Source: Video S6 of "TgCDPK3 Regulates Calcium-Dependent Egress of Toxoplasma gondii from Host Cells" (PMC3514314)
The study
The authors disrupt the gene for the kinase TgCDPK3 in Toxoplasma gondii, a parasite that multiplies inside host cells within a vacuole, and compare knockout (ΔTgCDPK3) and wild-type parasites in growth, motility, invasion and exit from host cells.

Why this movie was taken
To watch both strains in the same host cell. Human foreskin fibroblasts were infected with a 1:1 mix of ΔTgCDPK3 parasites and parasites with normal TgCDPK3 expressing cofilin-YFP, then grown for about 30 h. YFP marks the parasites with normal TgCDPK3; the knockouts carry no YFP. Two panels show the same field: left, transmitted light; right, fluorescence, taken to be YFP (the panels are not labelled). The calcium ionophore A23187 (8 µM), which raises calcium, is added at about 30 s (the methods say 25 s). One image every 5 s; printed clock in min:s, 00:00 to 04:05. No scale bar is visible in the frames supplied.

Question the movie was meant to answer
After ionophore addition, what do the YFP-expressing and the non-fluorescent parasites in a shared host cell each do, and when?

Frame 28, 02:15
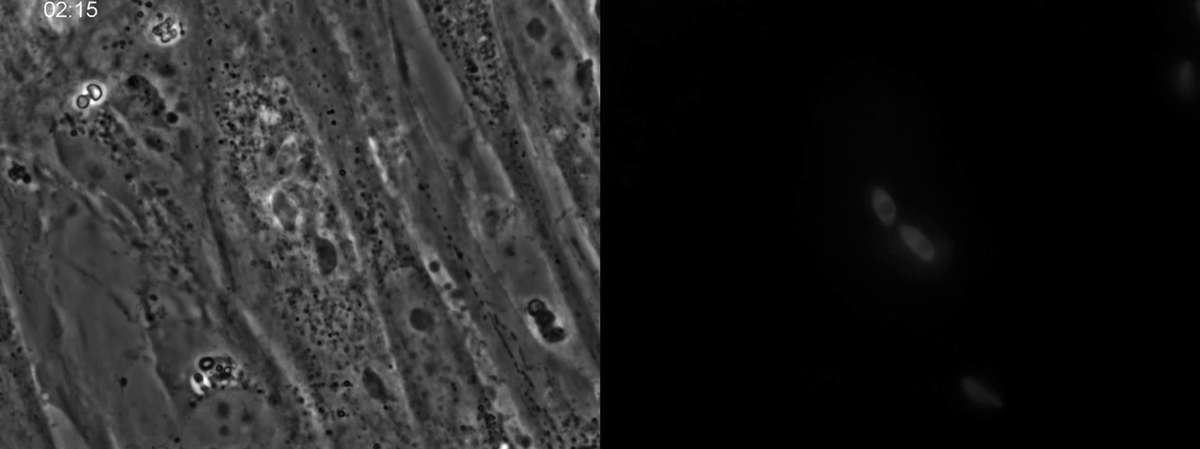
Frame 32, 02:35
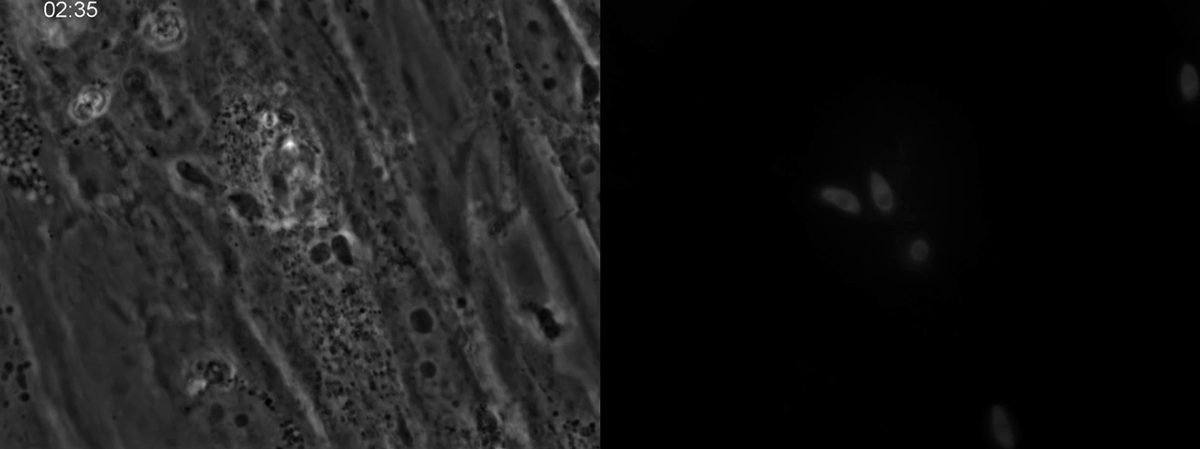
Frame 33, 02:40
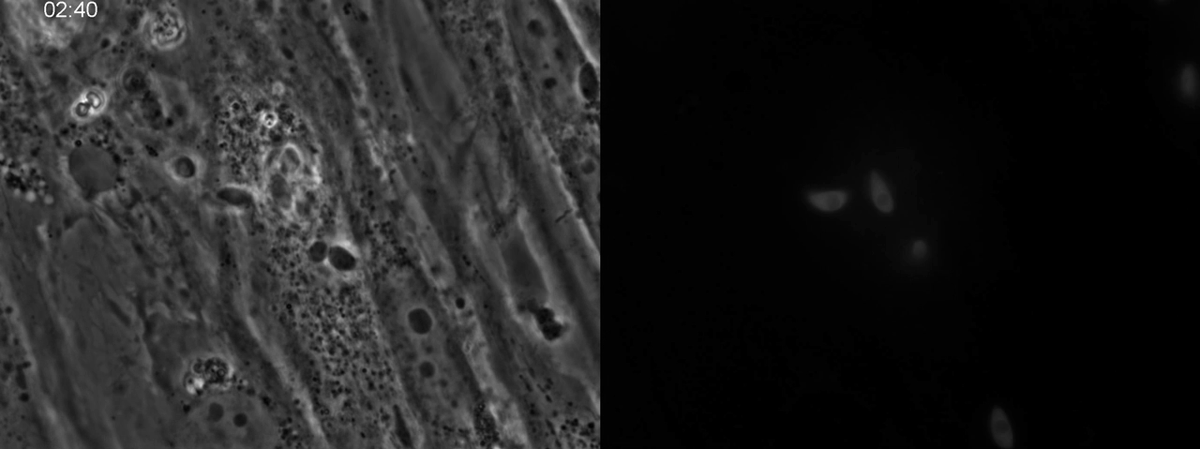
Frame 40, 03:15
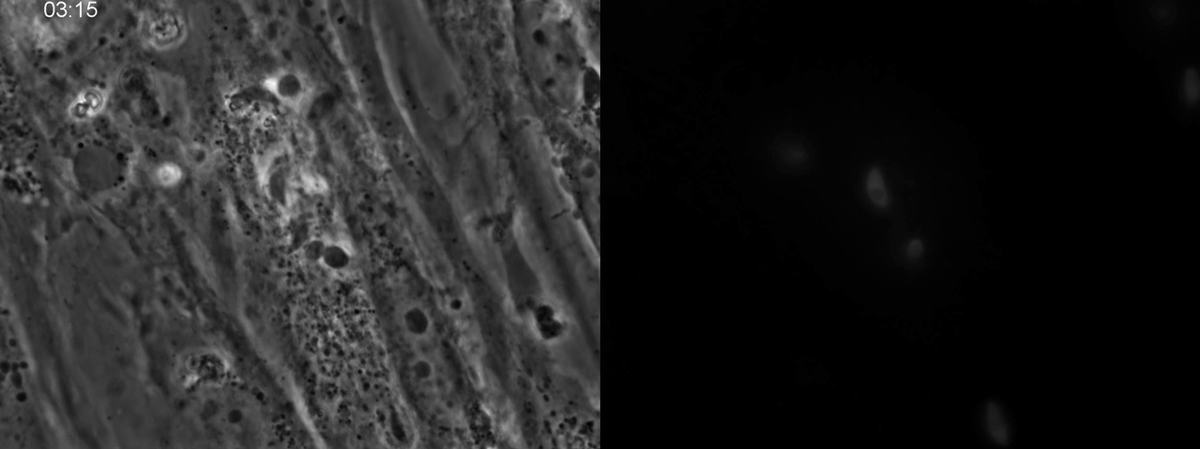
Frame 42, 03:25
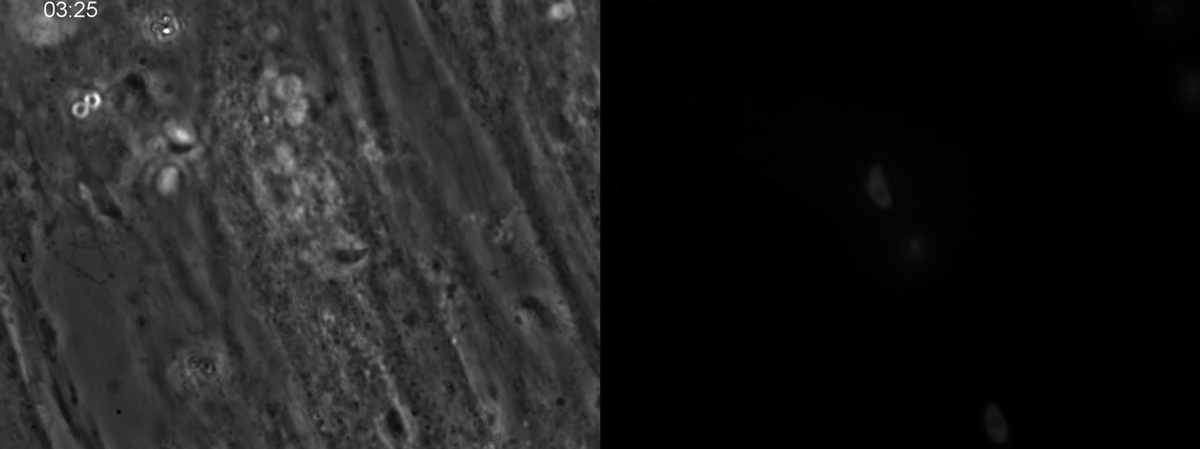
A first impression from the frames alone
YFP parasites move into the knockouts' position, and one stays there inside a bright-rimmed outline. Seen: when the rosette opens, several YFP parasites spread toward the knockout groups instead of scattering evenly. At 02:10 a blurred YFP glow lies over the larger group. By 02:15 a YFP spindle coincides with a rim-bounded oval in the knockout area, so at least one oval that the notes attributed to knockouts belongs to a YFP parasite. It hardly moves until 04:05. At 02:40-02:45 and at 04:05 it appears to share a bright-rimmed profile with a non-fluorescent body. Inference: a YFP parasite may have torn or entered the knockouts' vacuole, which would be a direct mechanical route for freeing them. Overlap in height, or a phase halo around a single parasite, could look the same.

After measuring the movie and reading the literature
A normal parasite lodges beside the mutants
In one shared host cell, normal parasites leaving their compartment move over the place held by egress-defective mutants and one stays wedged there, but the film cannot show whether it broke into the mutants' compartment, and its bright outline is most simply an optical halo.

What cannot be tested comes first: no vacuole-membrane marker, no height information and no second mixed-infection movie exist here, so entry or tearing of the knockout vacuole is untested. Everything below is one cell.

One YFP rosette (normal TgCDPK3) abuts two groups of non-fluorescent knockouts. One YFP parasite leaves south-east at 1:50. The rosette opens at 2:05, and at 2:10 a sharp spindle and a blurred glow extend over the knockout ground. From 2:15 to 4:05 a YFP spindle lies there, creeping less than half its length over the last 85 s. So one oval in the knockout area is a YFP parasite; its neighbour at 4:05 is non-fluorescent. The spindle fills the notch between the two groups and touches the tip of the smaller one, not the middle of either. About four visible YFP bodies go toward the knockouts and one away, too few for a preferred direction.

The rim is weak evidence for enclosure. Both isolated YFP parasites measured also have bright rims, and with focus lost the peak lies at 9-11 px for spindle and control alike, as a halo would behave. Against this, the spindle's rim is brighter than the south-east control in 9 of 9 frames; its surroundings are brighter too, which may be why.

The order of events fits contact. The small group brightens at 2:05 and the larger at 2:15, after YFP arrival, while the adjacent patch, nucleus and outside do not. The larger group's pattern is stable to 2:10 and then breaks up; a knockout is outside at 2:25. But in a single-strain egress movie three vacuoles also break up in sequence with local brightening, and other host patches in this movie change mildly as well. Contact is therefore permitted but not required. The smaller group is largely hidden by YFP parasites at the critical frames.

The paper reports the rescue, attributes it to host rupture and potassium, and recalls that wild-type egress disrupted both kinds of vacuole in a perforin-knockout study. Its Fig. 5A shows the spindle over the circled knockout position without remark; Fig. 4A shows wild-type and knockout vacuole leakage separately. The perforin paper could not be opened, and the other papers were read only around search words, so absence from print is not claimed.

Files s005 and s006 appear swapped relative to Fig. 3F.

Verdict: a real detail, most likely ordinary egress traffic with a phase halo; mechanical help from contact remains possible at about one in four.

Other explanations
1. A YFP parasite tears or pushes open the knockout vacuole (about 30%). The tests it needs, a membrane marker and height, cannot be run here. For: with YFP masked, brightness in the small group rises 1.08 to 1.30 at 2:05, in the upper part of the larger group 1.09 to 1.28 at 2:15, while the adjacent right-hand patch (1.07 to 1.00), nucleus (1.07 to 1.05) and outside (0.95 to 0.94) do not rise over 2:05-2:15. Pattern correlation of the larger group is 0.82-0.96 through 2:10, then 0.61, 0.51, 0.34; the granular host patch dips to 0.75 and recovers to 0.90. YFP arrives at 2:05-2:10; the first clear non-fluorescent body outside is at 2:25. Against: the same local, staggered brightening occurs in the single-strain control; other parts of the host change mildly too (granular patch 1.17 to 1.28 by 2:20, southern patch 1.10 to 1.18 by 2:35), so host rupture or ion change is not excluded; the small-group patch is largely YFP parasite (32% of pixels usable at 2:05, 18% at 2:10); YFP haze can leak past the mask.
2. A YFP parasite and a knockout truly share one vacuole (about 5%). For: adjoining outlines, higher rim. Against: a bright band between them.
3. Overlap in height only, no contact (about 5% as a full account). For: the blurred 2:10 glow. Against: spindle and neighbours are sharp together in many frames.
4. Channel lag or misregistration: excluded for the slow spindle, real for fast bodies.

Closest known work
Nearest opened: PMC3514314 (the source itself). Same: knockouts released after wild-type parasites egress from a shared host. Left as new: only that a YFP parasite comes to lie between the knockout groups, with local disorder there after YFP arrival (n = 1 cell). 
Kafsack et al., PLP1 knockout (tried under PMC2662845, not in the open collection; known only from the source's summary): wild-type egress disrupts both vacuoles in a co-infected host; whether it describes contact could not be checked, and it may already cover the mechanism. 
Opened at search words only: PMC3510250 and PMC4636360 (CDPK3 and egress; no co-infection passage found), PMC5473411 (MIC2 knockouts rupture the vacuole yet stay behind, so retained parasites are known), PMC7522308 and PMC6294395 (perforin; no relevant passage found).

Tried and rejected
My first reading took a brightness step at 2:10 as host-wide. That box held the vacuoles themselves; separate masked patches show the rise is mostly local, so the statement is withdrawn. My first reading also called the spindle's rim the same as the isolated parasite's; it is the same in kind but brighter in 9 of 9 frames. Landmark drift by phase correlation disagreed between regions by more than 15 px in several frames (far more in frame 45), so the SE YFP parasite served as reference. Unmasked correlation for the small group (0.36 at 2:10) is mostly YFP parasite and is not used. Dark-body segmentation mixes debris with parasites. In a check a higher threshold sometimes splits the SE parasite (frames 36, 38) or cuts it, so a check is used for the rim comparison.

